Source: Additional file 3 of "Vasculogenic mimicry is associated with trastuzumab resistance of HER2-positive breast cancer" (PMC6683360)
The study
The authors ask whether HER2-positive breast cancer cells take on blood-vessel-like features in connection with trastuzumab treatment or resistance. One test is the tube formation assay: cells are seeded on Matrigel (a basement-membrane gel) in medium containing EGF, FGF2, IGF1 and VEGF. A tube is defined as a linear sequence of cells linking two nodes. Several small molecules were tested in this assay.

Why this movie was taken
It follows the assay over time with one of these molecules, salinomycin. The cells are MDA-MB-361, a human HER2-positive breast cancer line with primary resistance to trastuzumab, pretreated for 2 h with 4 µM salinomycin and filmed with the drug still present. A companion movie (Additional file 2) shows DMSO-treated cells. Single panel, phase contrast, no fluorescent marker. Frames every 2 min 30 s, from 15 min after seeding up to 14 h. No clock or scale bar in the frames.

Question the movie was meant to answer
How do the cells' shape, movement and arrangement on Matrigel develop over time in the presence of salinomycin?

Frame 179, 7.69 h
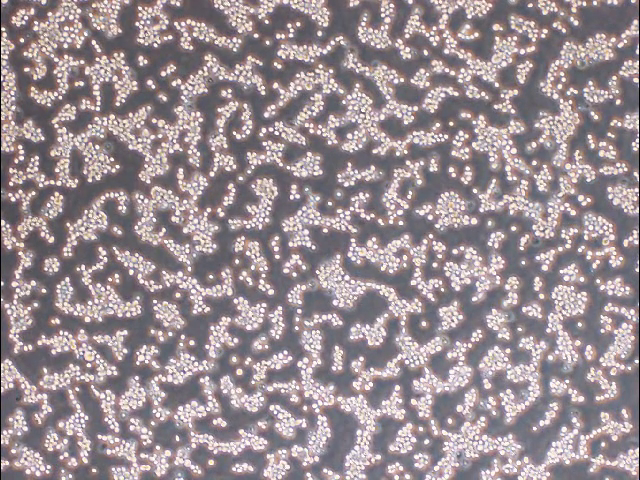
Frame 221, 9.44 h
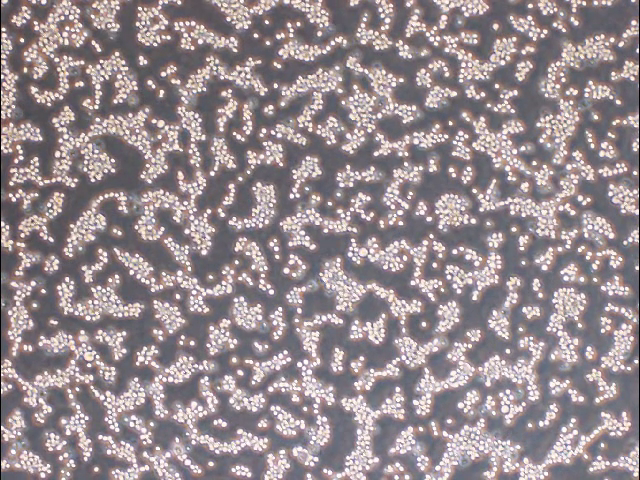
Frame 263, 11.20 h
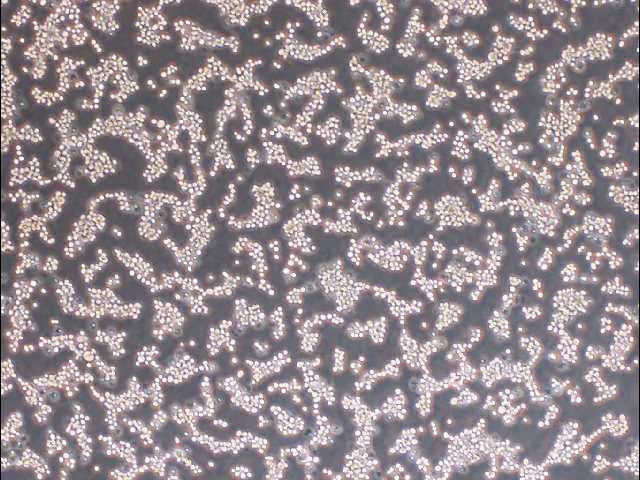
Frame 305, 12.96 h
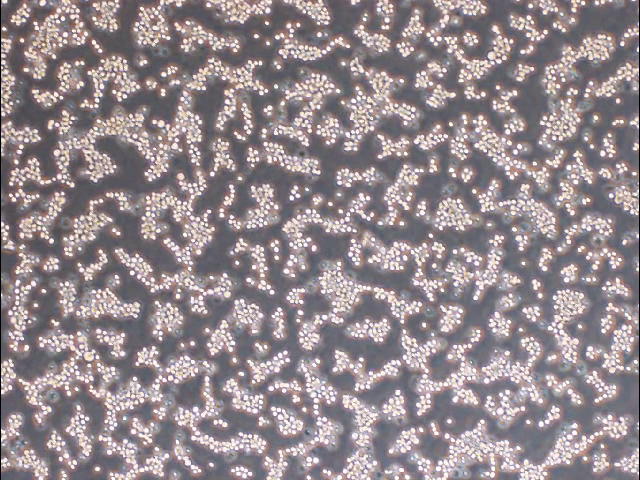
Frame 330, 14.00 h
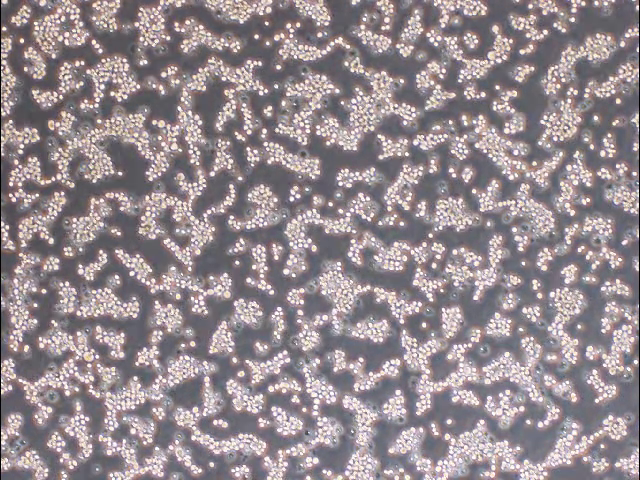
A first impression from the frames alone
Late wave of pale, dark-centred bodies at cluster margins, some ballooning within about 15 min. Seen: pale, wide, low-contrast bodies are rare early, become evident from about 8.5 to 9 h and are numerous by 14 h, beside cells that stay bright. Notes record two swelling out of clusters quickly, near 11.4 and 13.1 h. Established: loss of refractility with swelling is typical of membrane failure, and ionophores disturb ion and water balance. Inference: a swelling, lytic form of death may be involved rather than only classical shrinking apoptosis. Similar but apparently fewer bodies in DMSO mean drug specificity is unproven; flattening of live cells and focus changes are alternatives.

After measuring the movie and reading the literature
More burst-looking dead cells late under salinomycin
From about 8.5 hours after seeding, pale swollen bodies that look like burst dead cells build up among breast cancer cells kept in salinomycin; the untreated film has the same bodies but ends with about a third as many, and the clearest one there bubbled for hours, like a cell dying by apoptosis, before it ballooned.

What is not tested comes first: no dye shows that the pale bodies are dead, nothing tests mechanism, and there is one film per condition.

The bodies are real. They are 10-16 px wide against 5 px for a bright cell, often ringed with a dark centre, scarce at frames 100-150 and common at 330 in salinomycin. Neither focus nor repeated frames explains them.

DMSO makes the same bodies, and a few are present early. The later course differs. Classifier detections rise from 49 to 212 in salinomycin and from 54 to 86 in DMSO between frames 140 and 329. After blind scoring of 96 thumbnails, corrected counts are about 8 to 141 and 20 to 43, an end ratio of 3.3 (2.1-5.6). At frame 140 the two films cannot be told apart with confidence (ratio 0.42, 0.13-1.05). Against a large drug effect, the end ratio is only 1.9 (1.2-3.2) per unit of cell edge, because DMSO cells gather into cords, and some DMSO bodies vanish from view. Edge length in salinomycin is flat, however, so its own rise is not geometry.

The rapid ballooning was followed in three salinomycin and two DMSO cells, not counted across the field. It does not point to a special lytic death. An isolated DMSO cell at (516,100) was bright until frame 184, bubbled into many lobes for about 3.3 h, then became a smooth ring within two frames at 266. A second DMSO cell, and the salinomycin cell at (354,426), also looked lobed before paling. The salinomycin cell at (170,190) flickered as bright spots for about half an hour first; (554,343) is ambiguous. This is the known course of apoptosis ending in secondary necrosis (PMC6994697). Primary lysis in some salinomycin cells remains possible, since most precursors are hidden in clusters. Some bodies merely drift in.

My reading: the drug probably raises the rate of an ordinary death that also happens without it. The first reader's observation stands, including the caution about DMSO; the suggested swelling death is weakened, though an end stage of swelling and probable leakage fits.

The paper does not describe this: Fig 7d is too small, Fig 8 is at 2 h, Fig 5 has no drug, and no salinomycin death assay was found. Death by salinomycin in breast cancer cells is established. What remains is timing: the arrangement has already failed by 4.4 h, before the wave, whereas 72 h endpoints might include toxicity. Propidium iodide with caspase inhibition in both conditions would decide.

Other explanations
1. Primary swelling/lytic death in salinomycin, the first reader's idea (0.25 as main route). For: final ballooning takes minutes. Against: DMSO cells balloon just as fast after bubbling (2 of 2 followed), so ballooning does not identify it.
2. Ionophore-driven osmotic swelling (0.1). For: shown in trypanosomes (PMC3621689). Against: the DMSO bodies need no ionophore, and the wave is hours late. No ion or osmotic test.
3. Visibility or geometry explains the excess (0.25). For: DMSO cells form thick cords with less edge; the end ratio falls from 3.3 to 1.9 per edge length, 1.4 with raw counts; some DMSO bodies seen at 200-290 are gone by 330, so they may be engulfed, hidden or carried off. Against: the salinomycin edge length is flat from 140 to 329 (24,523 to 23,052 px) while raw detections rise 4.3-fold and corrected ones about 17-fold (interval 8-50); DMSO rises 1.6-fold raw, 2.1-fold corrected.
4. Spread living cells (0.05). Against: minutes-fast onset, round rings, passive drift.
5. Focus or compression (0.03): bodies visible early (337,194 from frame 100), no salinomycin sharpness change.
6. Ferroptosis: cannot be told apart here.

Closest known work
Nearest: PMC8350729 (opened in passages), review: salinomycin kills breast cancer cells by apoptosis, autophagy and necrosis, and apoptosis or autophagy may end in secondary necrosis; cites anti-HER2 salinomycin nanoparticles toxic to BT-474 and MDA-MB-361. Same drug, line and death types. Left as new: only the live timing on Matrigel beside a DMSO film.
PMC3446972 (opened in passages): apoptotic features and autophagy in breast and colon lines, fixed endpoints.
PMC4486428 (opened in passages): necrosis and apoptosis in glioma cells, 5 uM, viability falling at 48 h.
PMC3621689 (opened in passages): sodium influx and swelling in trypanosomes, 100 uM in the swelling assay.
PMC6994697 (opened in passages): label-free films; apoptotic bubbling followed by secondary necrosis, separated from primary lysis. Same sequence as the DMSO cell; salinomycin not seen in those passages.
PMC10651934, PMC10770371 (abstracts only): salinomycin and ferroptosis.

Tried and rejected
Dark-centre detector: marked edge halos. Blue-minus-red map: no separation. Grey area away from cells: many halos. Classifier before frame 140: false positives dominate. Automatic backward tracker for onset: drifted onto neighbours for most bodies and failed as an onset finder; replaced by fixed-position strips. Classifier recall was not measured; training labels come from frame 330, so late precision is favoured; precision at 140 rests on 24 thumbnails per film. One scorer throughout. My first draft put primary lytic death at 0.45; the a check strips went against it.

